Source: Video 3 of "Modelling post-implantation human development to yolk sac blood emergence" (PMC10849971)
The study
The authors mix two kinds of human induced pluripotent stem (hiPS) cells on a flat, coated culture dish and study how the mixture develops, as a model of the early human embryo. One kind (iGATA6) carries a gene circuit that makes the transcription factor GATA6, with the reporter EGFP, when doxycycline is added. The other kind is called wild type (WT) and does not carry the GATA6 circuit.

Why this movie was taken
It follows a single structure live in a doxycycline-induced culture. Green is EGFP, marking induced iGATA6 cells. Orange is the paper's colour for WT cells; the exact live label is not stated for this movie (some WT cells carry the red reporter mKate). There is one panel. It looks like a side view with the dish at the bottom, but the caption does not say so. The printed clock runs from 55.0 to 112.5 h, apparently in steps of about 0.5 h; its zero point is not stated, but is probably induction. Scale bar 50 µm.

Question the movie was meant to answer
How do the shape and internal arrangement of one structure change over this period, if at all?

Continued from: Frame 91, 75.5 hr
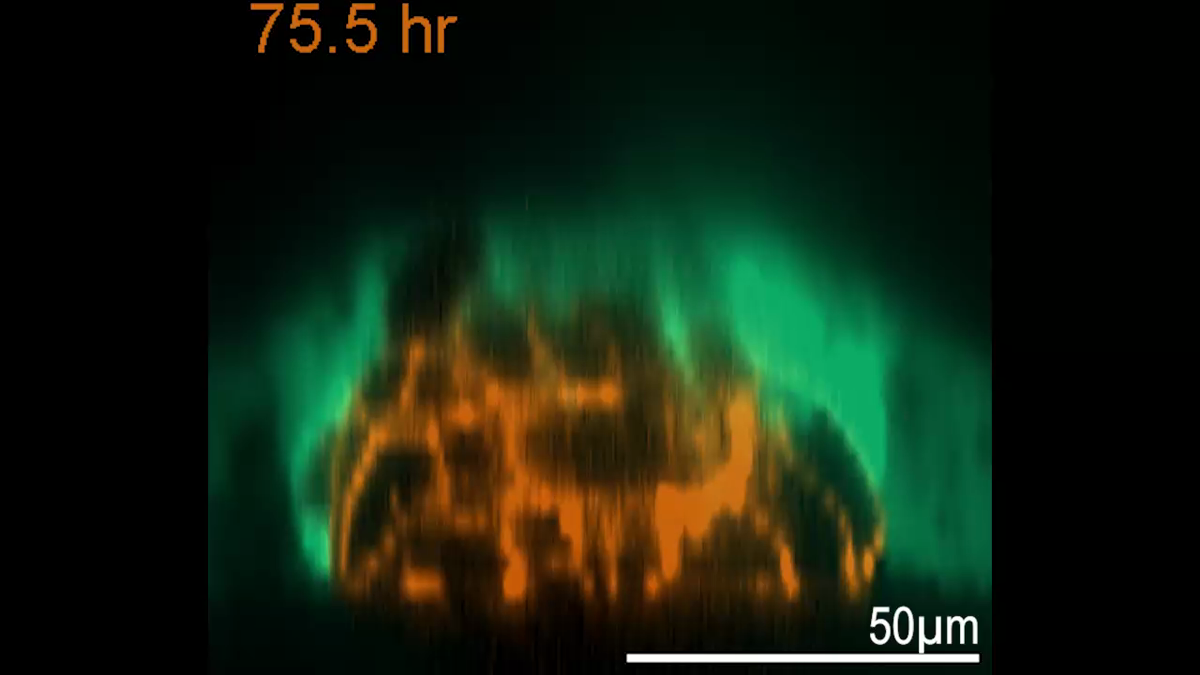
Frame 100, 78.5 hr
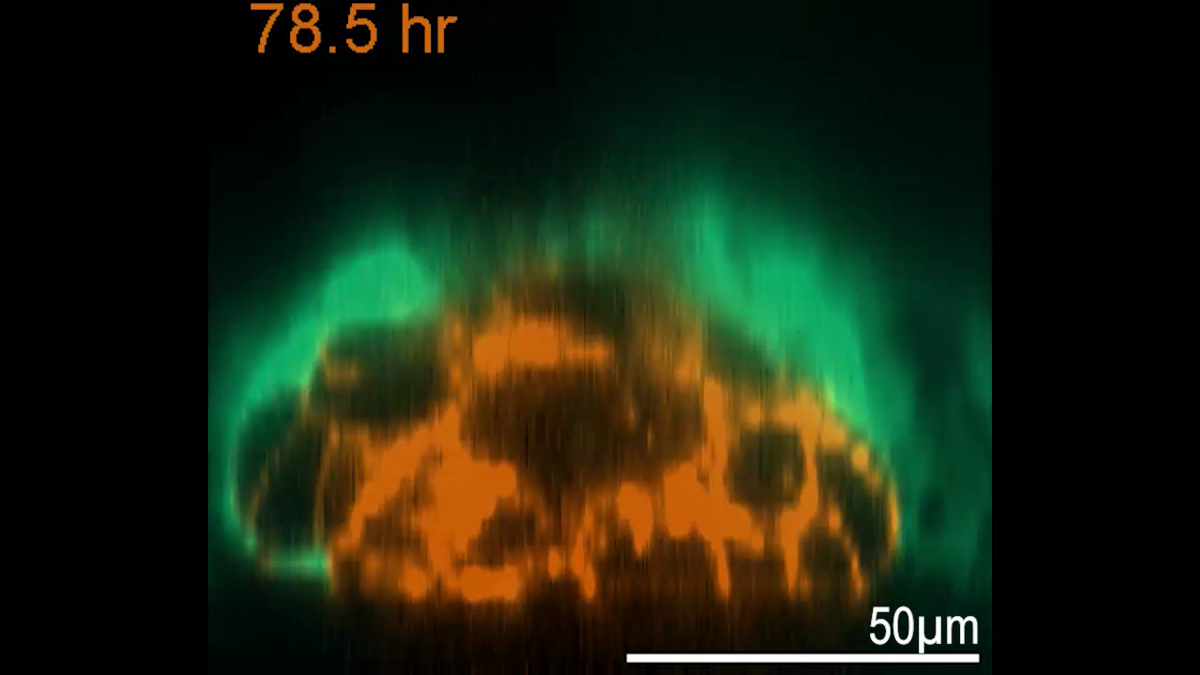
The WT cells now surround a wide central compartment, which strengthens the case for a lumen. A compartment persists through most of the interval, staying about 16–20 µm across until 77.5 h. It then widens to about 29 µm at 78.0 h and 35 µm by 78.5 h, too wide for a typical single cell. Fluid entering a shared apical space while WT cells rearrange around it could produce this. The faint label inside may be blur, but merged cell interiors or a shifting section are not excluded. Bright WT patches bound its roof and lower sides. WT label as a whole brightens by about half between 77.5 and 78.5 h while EGFP changes little, so these patches are not in themselves evidence of membrane gathering. A bright body near the compartment at 76.0–76.5 h is gone by 77.5 h; it could be a rounded or shed cell.

The cluster widens from about 79 to 92 µm, unevenly. iGATA6 cells still enclose it, but the EGFP crown dims by 78.5 h while the shoulders stay bright. The shoulder gap I noted closes by 76.0 h, so it was transient. Dark flank compartments return over an EGFP-positive foot; fine WT borders suggest at least some are cells.

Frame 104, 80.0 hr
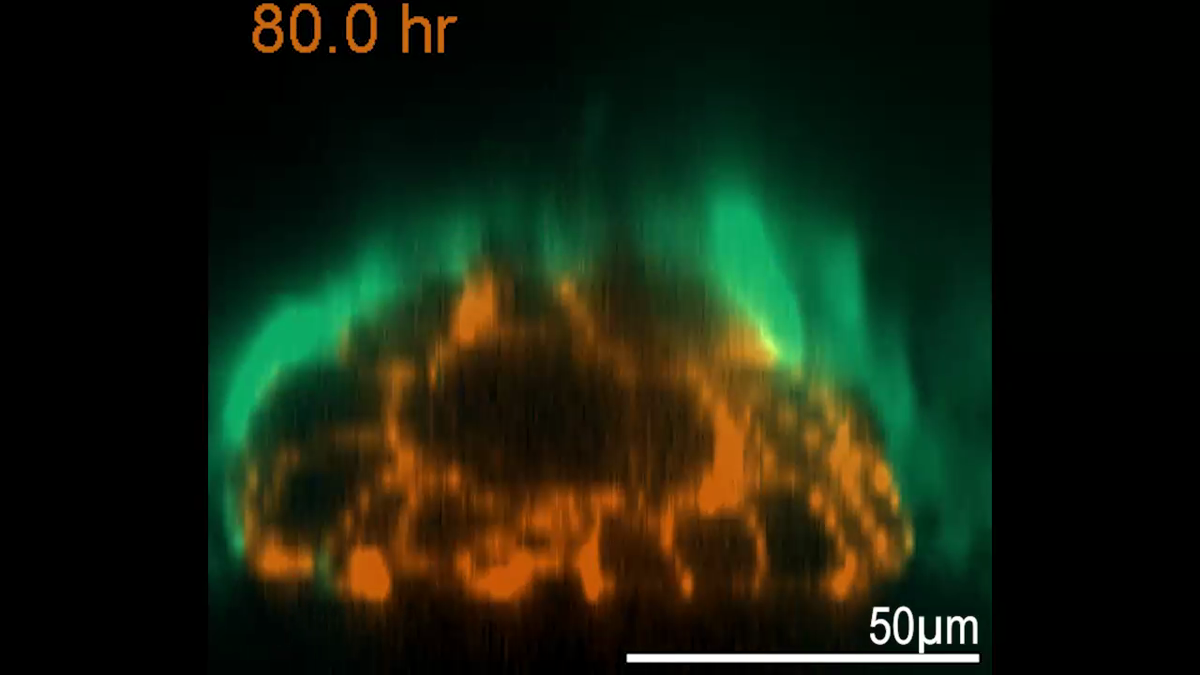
The WT cells now enclose a large, persistent central cavity, so a fluid-filled lumen becomes the most likely reading. It is about 41 µm across by 79.0 h, keeps that size at 79.5 h, and reaches about 43 by 20 µm at 80.0 h, from roughly 35 by 14 µm at 78.5 h. Few WT borders cross it and its interior has darkened, which makes merged cell interiors less likely. The whole cluster stays about 95 µm wide, so the cavity expands mainly at the expense of surrounding tissue, probably through fluid entry and cell rearrangement, although a moving section may exaggerate the first step.

Bordered WT cells form a thick floor, with a continuous labelled lining at 79.0–79.5 h that could be apical membrane but breaks into patches by 80.0 h. The roof is thinner and sparsely labelled.

On one flank, WT label now lies outside the shrunken EGFP-positive foot, which favours cells over the fluid gap I considered earlier. iGATA6 cells still cover the cluster unevenly.

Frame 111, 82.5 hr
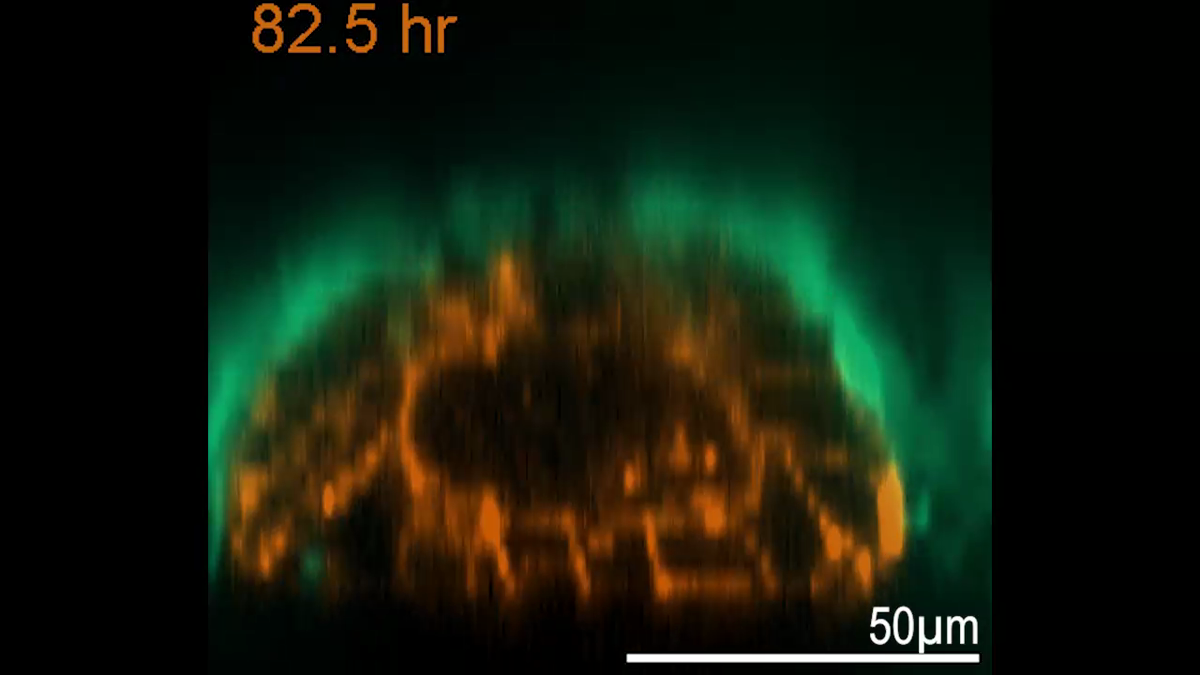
The WT cells now maintain their lumen rather than rapidly enlarging it, and they form a recognisable epithelium around it. The cavity stays about 43–48 µm across and usually 20–25 µm deep through 82.5 h. The cluster spans at least 96 µm; from 81.0 h one flank often meets the edge of the imaged field, so further spreading there could be missed. A sharp WT-labelled lining follows the cavity's sides and much of its floor, most complete at 81.5 h; this persistence strengthens the fluid-filled lumen reading and fits an apical surface, though no polarity marker is shown. Floor cells stand between this lining and the dish, and flank borders slant outward to the base, suggesting elongated cells arranged around the lumen. The roof remains blurred.

At 82.5 h several small WT-labelled bodies lie in the lower cavity: perhaps shed fragments, or floor cells bulging into the section.

Over the WT dome, thick EGFP-bright iGATA6 cells on both shoulders become thin layers by 82.5 h, probably by flattening or leaving the section. An unlabelled gap in the crown at 81.0–81.5 h has closed by 82.0 h, so the cover re-forms or the section shifts. The flank foot survives as an EGFP-positive spot about 2 µm wide at the base of the WT tissue, probably an iGATA6 fragment or process left beneath it.

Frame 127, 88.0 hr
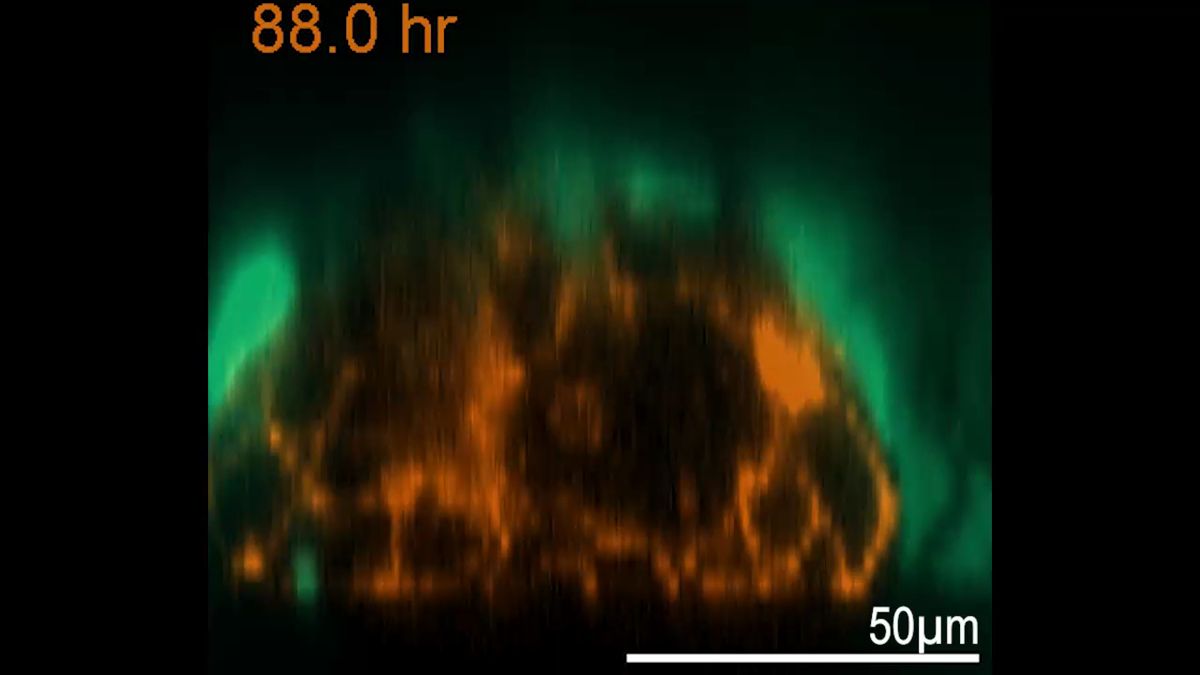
The WT epithelium keeps its lumen steady until 86.0 h, then reshapes it abruptly. Up to then the cavity stays about 44–49 µm across and 25–27 µm deep, with a smooth, almost continuous lining at 84.0 h and a lined roof by 84.5 h. Small labelled bodies line its base at 84.5 h and recur at 86.0 h, so they come and go and could be debris or bulging floor cells.

At 86.5 h a labelled partition crosses one side, and WT tissue then fills it; by 88.0 h the cavity is about 35 µm wide and 31 µm deep. Cells pushing inward with little fluid loss could explain this narrowing and deepening, but the indistinct new wall suggests that the section may cut an inward-folded or oblique wall. A ring-rimmed body about 7 µm across in the lumen could be a shed cell or a cell tip. Bright, compact WT bodies, at the roof by 87.0 h and in the opposite wall by 87.5–88.0 h, may be rounded dividing or dying cells.

A thick, EGFP-bright iGATA6 cell returns to one shoulder by 83.5 h and mostly persists, so the flattening I described was not lasting. The crown beside it becomes dim and patchy. The basal EGFP spot on that flank stays put within about 1 µm, so the section has probably not moved far near the dish, although higher tissue may have.

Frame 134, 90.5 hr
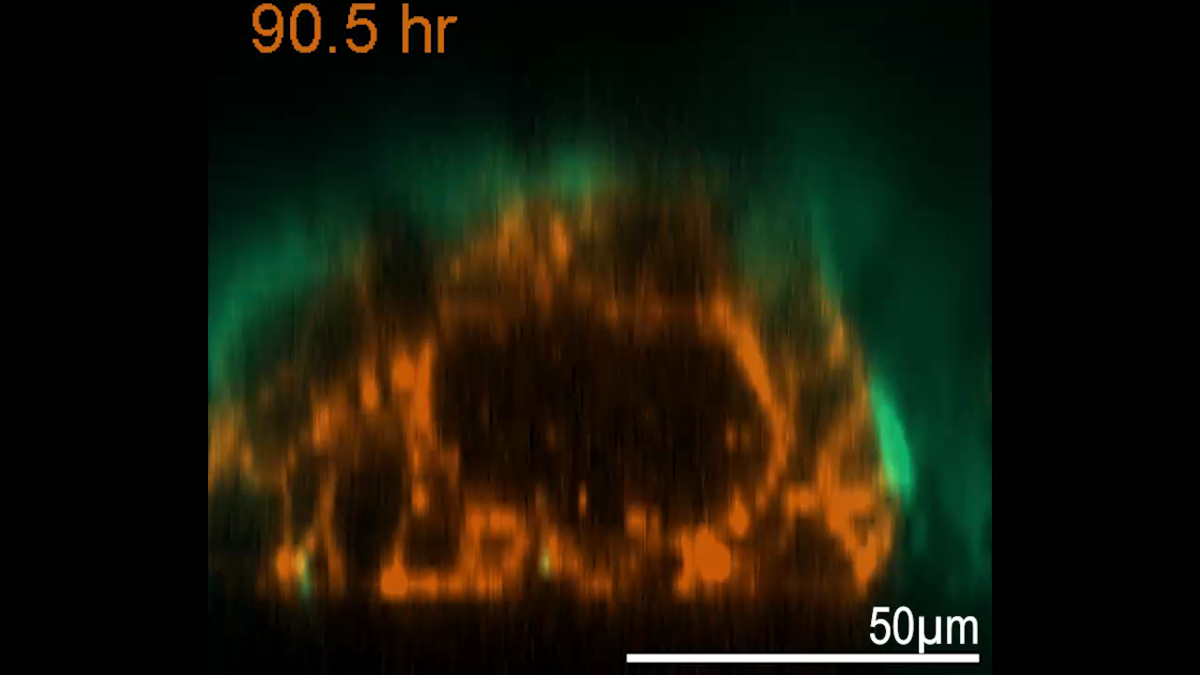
The WT epithelium regains its broad lumen, so the one-sided narrowing I described at 88.0 h was a passing inward bulge or an oblique cut through the wall, not lasting remodelling. The cavity re-widens from about 35 to 45 µm by 89.5 h and 49 µm by 90.5 h, while its depth settles back to 26–28 µm. The ring-rimmed body blurs at 88.5 h and is gone by 89.5 h.

A continuous WT-labelled lining crosses the roof by 89.5–90.0 h, beneath WT tissue nearly 20 µm thick, which fits an epithelium enclosing the lumen on all sides. WT label brightens by about half between 89.0 and 90.0 h with little change in EGFP, so the lining may look sharper partly for that reason. In one flank, a tall WT compartment standing on the dish becomes a closed, round profile about 17 µm across at 90.0 h, then gives way to short, bright borders. Mitotic rounding and division could explain this, but no chromosomes are visible.

The thick iGATA6 shoulder cell leaves the section by 90.0 h, leaving a dim cover; on the other flank, bright EGFP shrinks to a small lens. The basal EGFP spot persists in place, brightest at 89.5 h, and a second appears in the floor from 88.5 h; both may be iGATA6 protrusions or fragments.

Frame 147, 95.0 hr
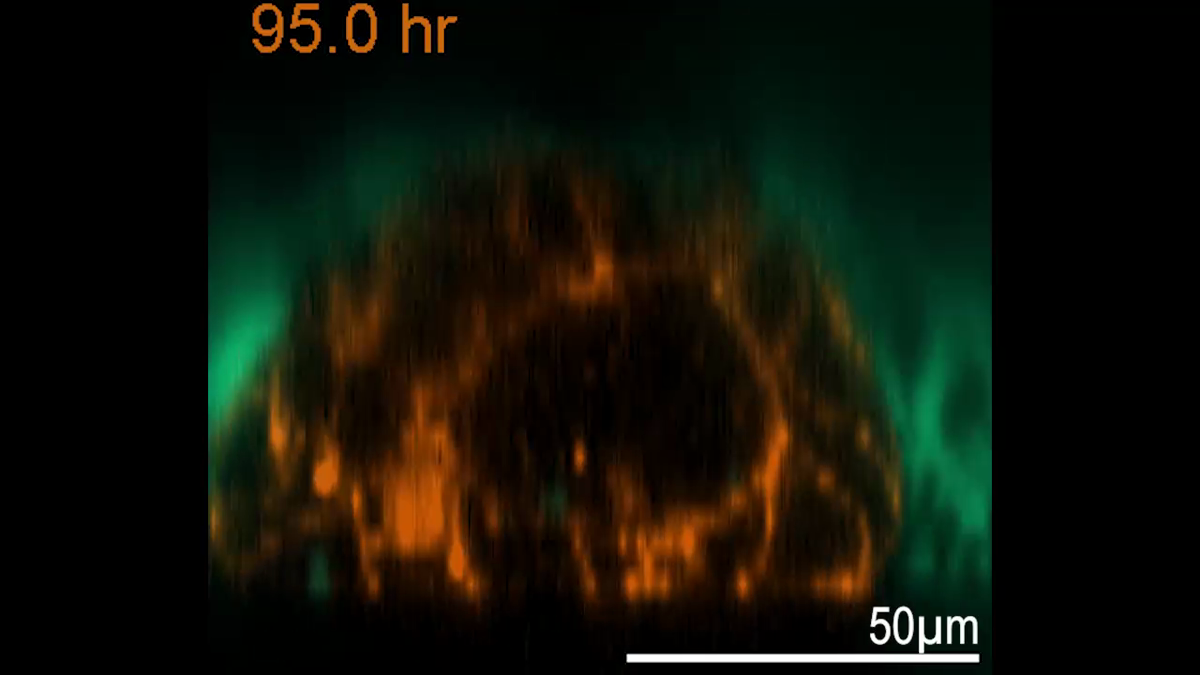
The WT epithelium reshapes its lumen from a flattened oval into a rounder, taller cavity. The lumen holds about 48–50 µm across through 92.5 h, then narrows to about 40 µm by 93.5–94.0 h as solid WT label fills in beside one wall. Its depth rises only afterwards, from about 25 to 32 µm by 95.0 h, when the roof and the WT dome both lift. Inward crowding of the wall followed by fluid redistribution could do this, though a moving section could too.

A ring-bordered compartment about 14 by 9 µm sits above the lumen at 94.0 and 94.5 h. By 95.0 h the lumen roof has risen to its level and a similar dark profile lies higher, beneath the crown. It is perhaps a cell carried outward within a thick roof, or a rounding cell; I see no opening between it and the lumen.

From 92.5 h, an unlabelled gap about 12–16 µm wide persists in the WT floor. Weakly labelled cells are as plausible as a break in the epithelium; a small EGFP-positive spot at its upper edge at 94.0–95.0 h could mark an iGATA6 fragment.

iGATA6 cells stay outside the dome, with bright EGFP shifting between shoulders and flanks and a dimmer crown by 95.0 h. The spot at the flank base is still in place.

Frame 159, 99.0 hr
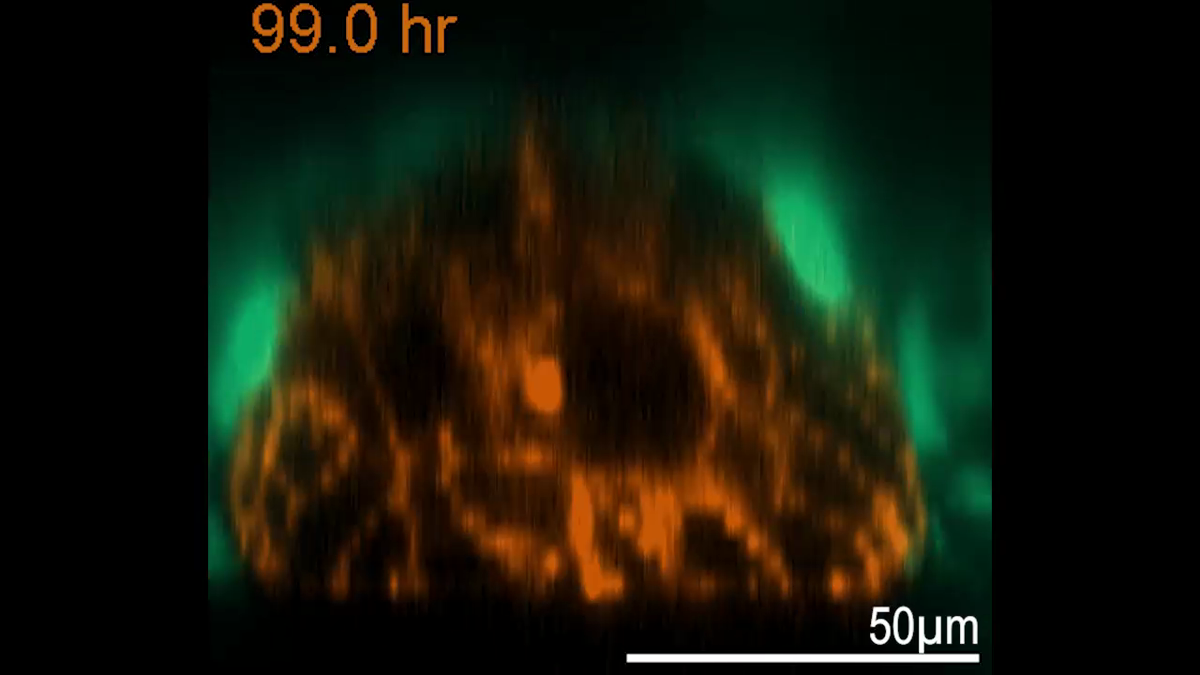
The WT epithelium holds its lumen through 98.5 h, then wall tissue fills nearly half of it within about half an hour. Until then the cavity narrows only slightly, from about 43 to 38 µm across, staying 27–32 µm deep with a clear lining, except at 95.5 h when haze veils one side. The solid WT patch beside that wall peaks then, about 13 µm across, and has dispersed by 96.5 h. By 99.0 h the cavity measures about 21 by 22 µm, and a solid WT-labelled body, about 5 by 8 µm, sits at its new edge. This could be a rounding cell, an inward fold or fluid loss, but the WT dome stays about 98 µm wide, and the similar episode at 88.0 h reversed, so an oblique section is at least as likely. The dark compartment beyond the new wall was already present, so the lumen has not clearly split.

A box-shaped WT cell about 14 µm wide at 97.0 h stands beside the floor gap. The gap itself stays mostly unlabelled to 98.5 h and is crossed by WT borders at 99.0 h, which favours weakly labelled cells over a break.

An EGFP-bright iGATA6 cell gradually appears on one shoulder from 97.5 h, probably migrating into the section. The long-lived EGFP spot at the flank base is lost after 96.5 h; small spots at the lumen floor at 96.0 and 98.0 h are brief.

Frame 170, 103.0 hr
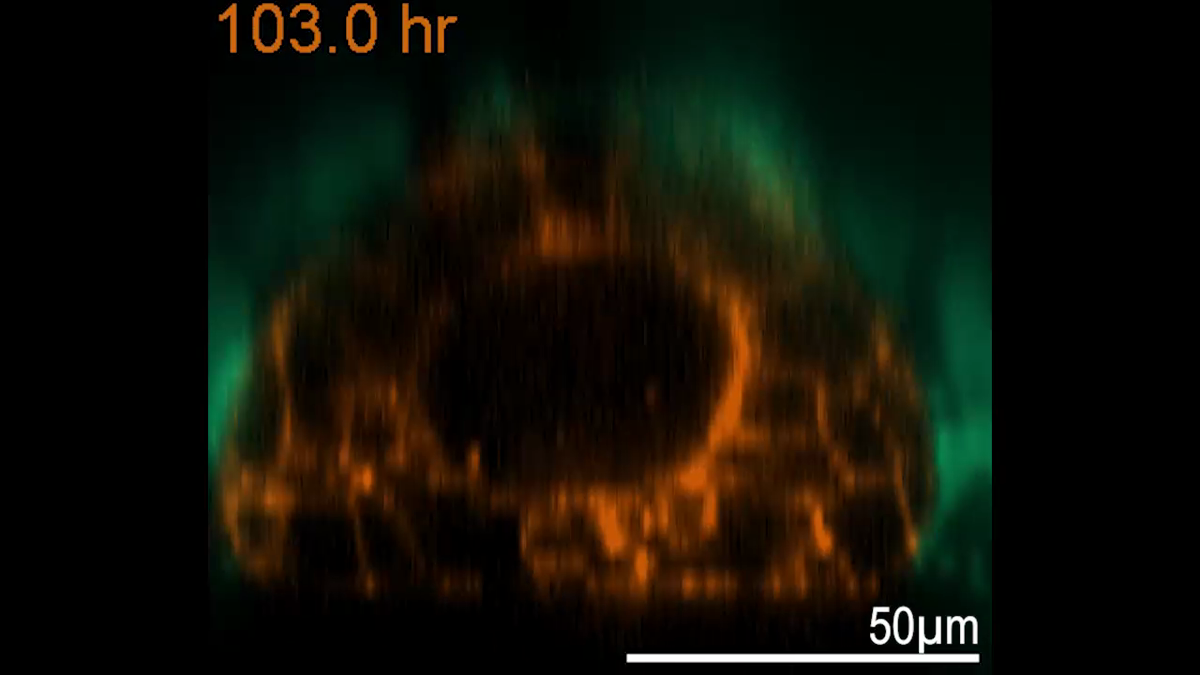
The WT epithelium recovers a broad lumen, so the sudden filling at 99.0 h was not lasting fluid loss. The cavity returns from about 21 to 34 µm across by 100.0 h, narrows again to about 20 µm at 101.0 h, then reopens to 41 µm within half an hour and reaches about 45 by 32 µm at 103.0 h. Bright WT material marks the encroaching edge both times. Such fast reversals favour a section passing in and out of an inward-bulging wall, though real movement of that wall is possible.

At 102.0 h a ring-bordered profile, about 12 by 16 µm, bulges from the opposite wall; by 103.0 h a smooth, dense lining replaces it. It may be a cell rounding near the apical surface. Compact bright bodies in the floor, most conspicuous at 101.0 h, persist in smaller number and could be rounded, dying or simply brighter cells.

The WT dome stays near 100 µm wide. The EGFP-bright iGATA6 shoulder cell fades into diffuse signal from 101.0 h, probably by leaving the section.

